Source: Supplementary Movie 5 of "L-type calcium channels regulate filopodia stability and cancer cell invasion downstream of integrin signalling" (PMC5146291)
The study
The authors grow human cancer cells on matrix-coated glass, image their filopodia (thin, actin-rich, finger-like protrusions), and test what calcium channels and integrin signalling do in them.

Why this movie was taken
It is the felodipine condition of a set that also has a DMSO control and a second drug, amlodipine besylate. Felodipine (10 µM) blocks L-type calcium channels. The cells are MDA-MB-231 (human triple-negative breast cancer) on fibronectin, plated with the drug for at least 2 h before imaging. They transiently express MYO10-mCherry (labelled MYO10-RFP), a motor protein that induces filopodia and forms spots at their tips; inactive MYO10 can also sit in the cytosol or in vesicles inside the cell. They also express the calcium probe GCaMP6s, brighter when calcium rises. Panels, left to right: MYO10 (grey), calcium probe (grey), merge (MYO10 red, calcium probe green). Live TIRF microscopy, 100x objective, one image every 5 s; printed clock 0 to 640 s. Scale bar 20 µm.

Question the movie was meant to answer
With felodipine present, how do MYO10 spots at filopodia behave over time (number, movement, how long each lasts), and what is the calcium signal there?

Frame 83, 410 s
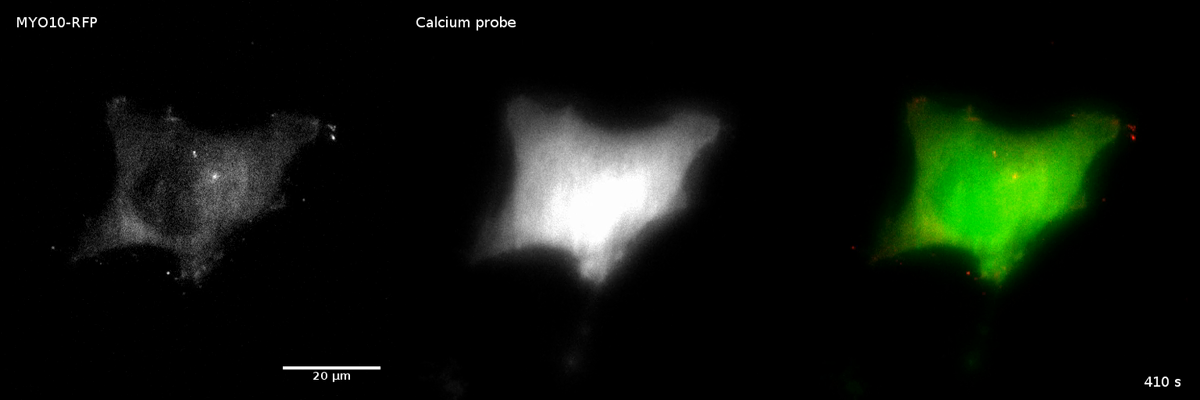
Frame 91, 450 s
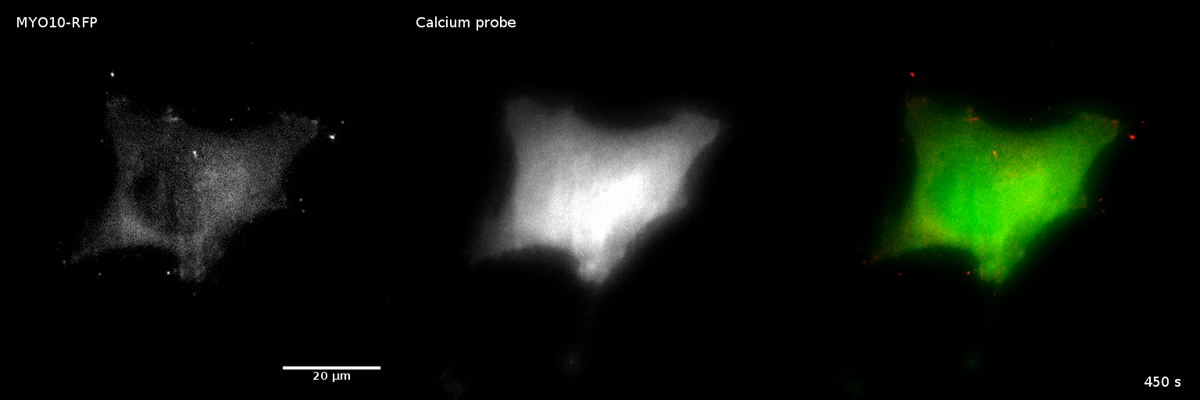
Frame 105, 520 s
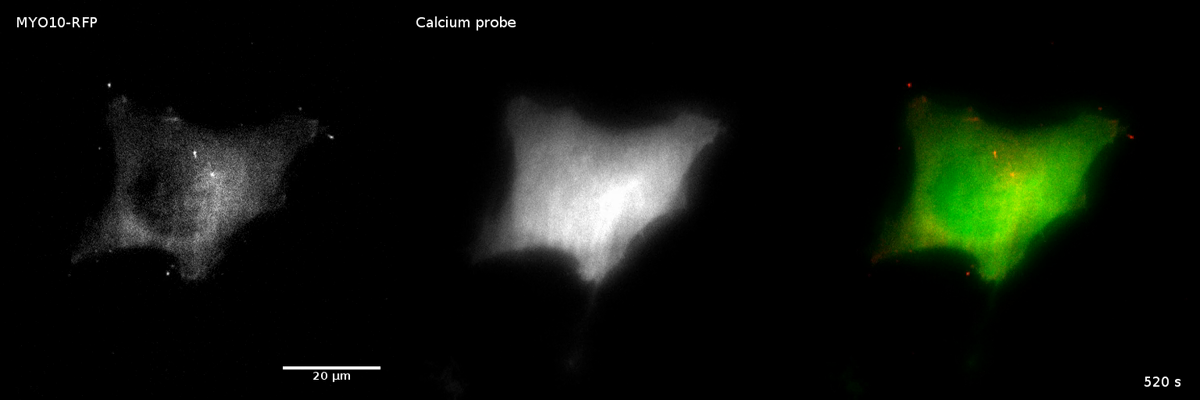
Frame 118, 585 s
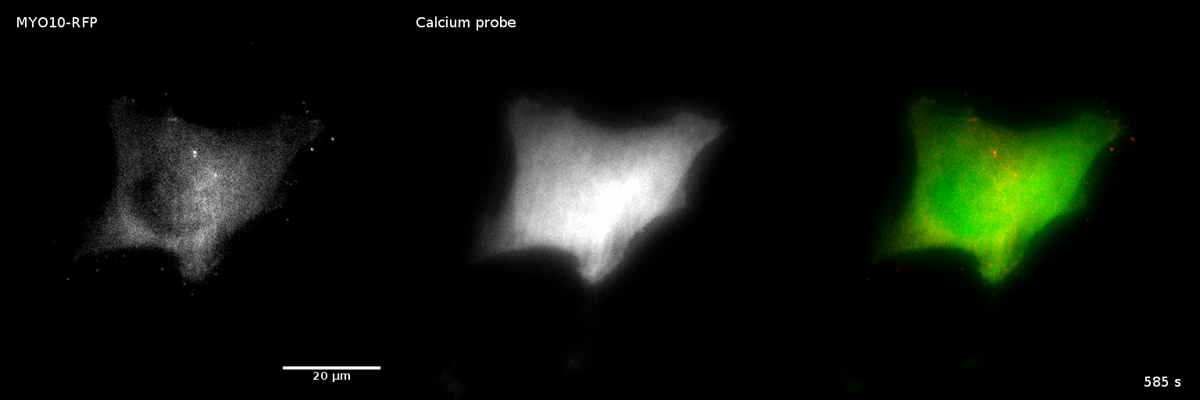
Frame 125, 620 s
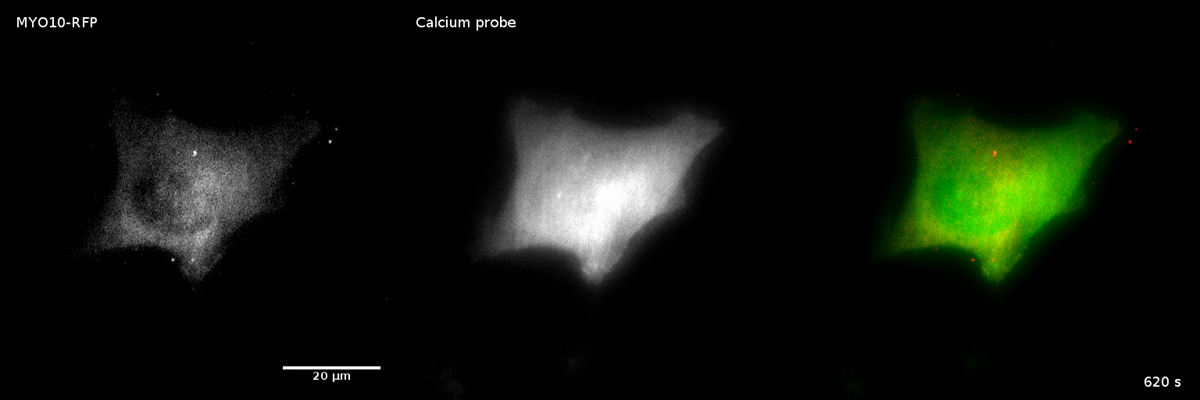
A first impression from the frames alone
A settled MYO10 tip regrows twice under felodipine and lasts to the end. Seen: this MYO10 spot is compact and nearly still at 345-365 s. It moves about 2 µm outward by 375 s with MYO10 along the shaft, then settles for more than a minute. It elongates toward the cell at 505-520 s, steps out about 1 µm at 525 s and recondenses into a spot. Known: extension restarting from adhered MYO10 tips is described (PMC5651867). Inference: a cycle of pausing at a contact, MYO10 supply along the shaft and regrowth can still run with L-type channels presumably blocked. The shaft MYO10 seen just before the second step may be the supply for it.

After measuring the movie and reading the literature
A paused filopodium tip jumps outward twice
In one cancer cell given a calcium-channel blocker, the motor-protein spot on one filopodium paused, jumped outward by 1-2 micrometres, crept back, paused and jumped again, a kind of regrowth that is already described in cells without the drug.

What cannot be tested comes first. There is no actin, membrane or adhesion label and only one felodipine movie, so real lengthening, adhesion at the pause site and channel block at this tip stay inferred. The evidence is two steps of one filopodium in one cell.

The steps themselves are there. A MYO10 spot sits still at 340-365 s; a leading spot emerges from it and lies 1.9 µm further out by 375 s, joined to the old site by a streak. It creeps back about 0.75 µm and settles. From 485 s the MYO10 lengthens rearward, one outward attempt at 505 s fails, and at 525 s it steps out 1.0 µm and creeps back again. Drift is sub-pixel and no frames repeat. A tip is traceable to 640 s, but its signal halves at 570 s and it drifts sideways, so late identity is only probable.

The sequence matches published multi-cycle elongation of MYO10 filopodia (PMC5651867) and second-phase elongation, a new punctum emerging from an existing one (PMC11527427). Two measurements go against it: both steps, about 0.2 µm/s, are faster than mean filopodium extension in two papers, and step 2 lacks the sharp turn. MYO10 sliding along existing actin is therefore the main rival.

Whether MYO10 supply drives the steps is undecided. Total signal rises just before step 1. Before step 2 shaft signal rises, but tip plus shaft falls about 30% and partly recovers at the step. Between the steps, at 405-415 s, a neighbouring tip fades and this one brightens through a bridge. This suggests contact or merger, but the gain comes before the loss and the sum rises, so transfer is not shown.

Independence from L-type channels is also untested. Calcium at this tip is close to cell-edge haze, and felodipine has other micromolar targets. A similar leading spot occurs without the blocker in 2 of 4 other movies: clearly with talin, probably in DMSO. The detector caught one of the two steps here, so no rates can be compared.

The source text does not describe the event in the passages read, but Figure 4c boxes this very corner. Composites starting near 345-360 s reproduce its inset: three of its coloured spots are probably one persisting tip, shown as an example of turnover. The paper's pooled lifetimes do not rest on that inset. The supplement's image pages were not opened. Overall: real, ordinary in kind, and new only as one case under felodipine.

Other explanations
1. MYO10 sliding along an already longer actin bundle or a merged filopodium (about 0.2): for, step speed near the 237-247 nm/s of intrafilopodial movement in PMC5651867, and a probable contact with the neighbour at 410 s; against, no MYO10 signal ahead before step 2 (27), though unlabelled actin cannot be excluded; second-phase speeds in PMC11527427 have median 110 nm/s and reach 3000 nm/s. 
2. Filopodium swinging or bending into the TIRF field at constant length (about 0.08): for, sideways drift and 30-50% intensity changes; against, two spots at once at 370 s and continuous streaks. 
3. Two filopodia crossing (about 0.05): for, crowded corner at step 1 and after 565 s; against, step 2 has one isolated spot before and after. 
4. Drift, splice or focus artefact (under 0.02): against, sub-pixel drift, no duplicates, neighbouring tip still during step 1.

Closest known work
Nearest: PMC5651867 (opened): slow-down, tip retraction and second extension of MYO10 filopodia, lengths 2.37 and 2.45 µm, with actin, integrin, vinculin and Arp2/3; also MYO10 jumping on filopodium merging. Differs: no blocker, sharp turn between phases. PMC11527427 (opened): second-phase elongation from an existing tip punctum, 51 trajectories in 19 U2OS cells, crediting Watanabe 2010 (not opened); no drug. PMC6689027 (opened): growth interrupted by pauses and shrinking, rearward MYO10 patches, HeLa on fibronectin. PMC5146291 (source, opened). PMC4167701: seen in search only. Left as new: only that 1 filopodium in 1 felodipine-treated cell did it twice.

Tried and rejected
Restart rate per condition: first detector found zero in the main movie (wrong scale, failed its positive control), discarded; second found 1 of 2 main-movie steps, so presence only. Shaft supply as the cause: not decided; step 1 totals are for it, step 2 totals mostly against. Balanced transfer from the neighbour at 410 s: not shown, the gain precedes the loss and the sum rises. Calcium at this tip: 11 against 6 grey levels around it, in cell-edge haze; three readable tips or more in controls read about 60-235 against 0-41; display scaling differs and volume is uncontrolled, so channel block cannot be judged. No step-linked calcium change by eye.

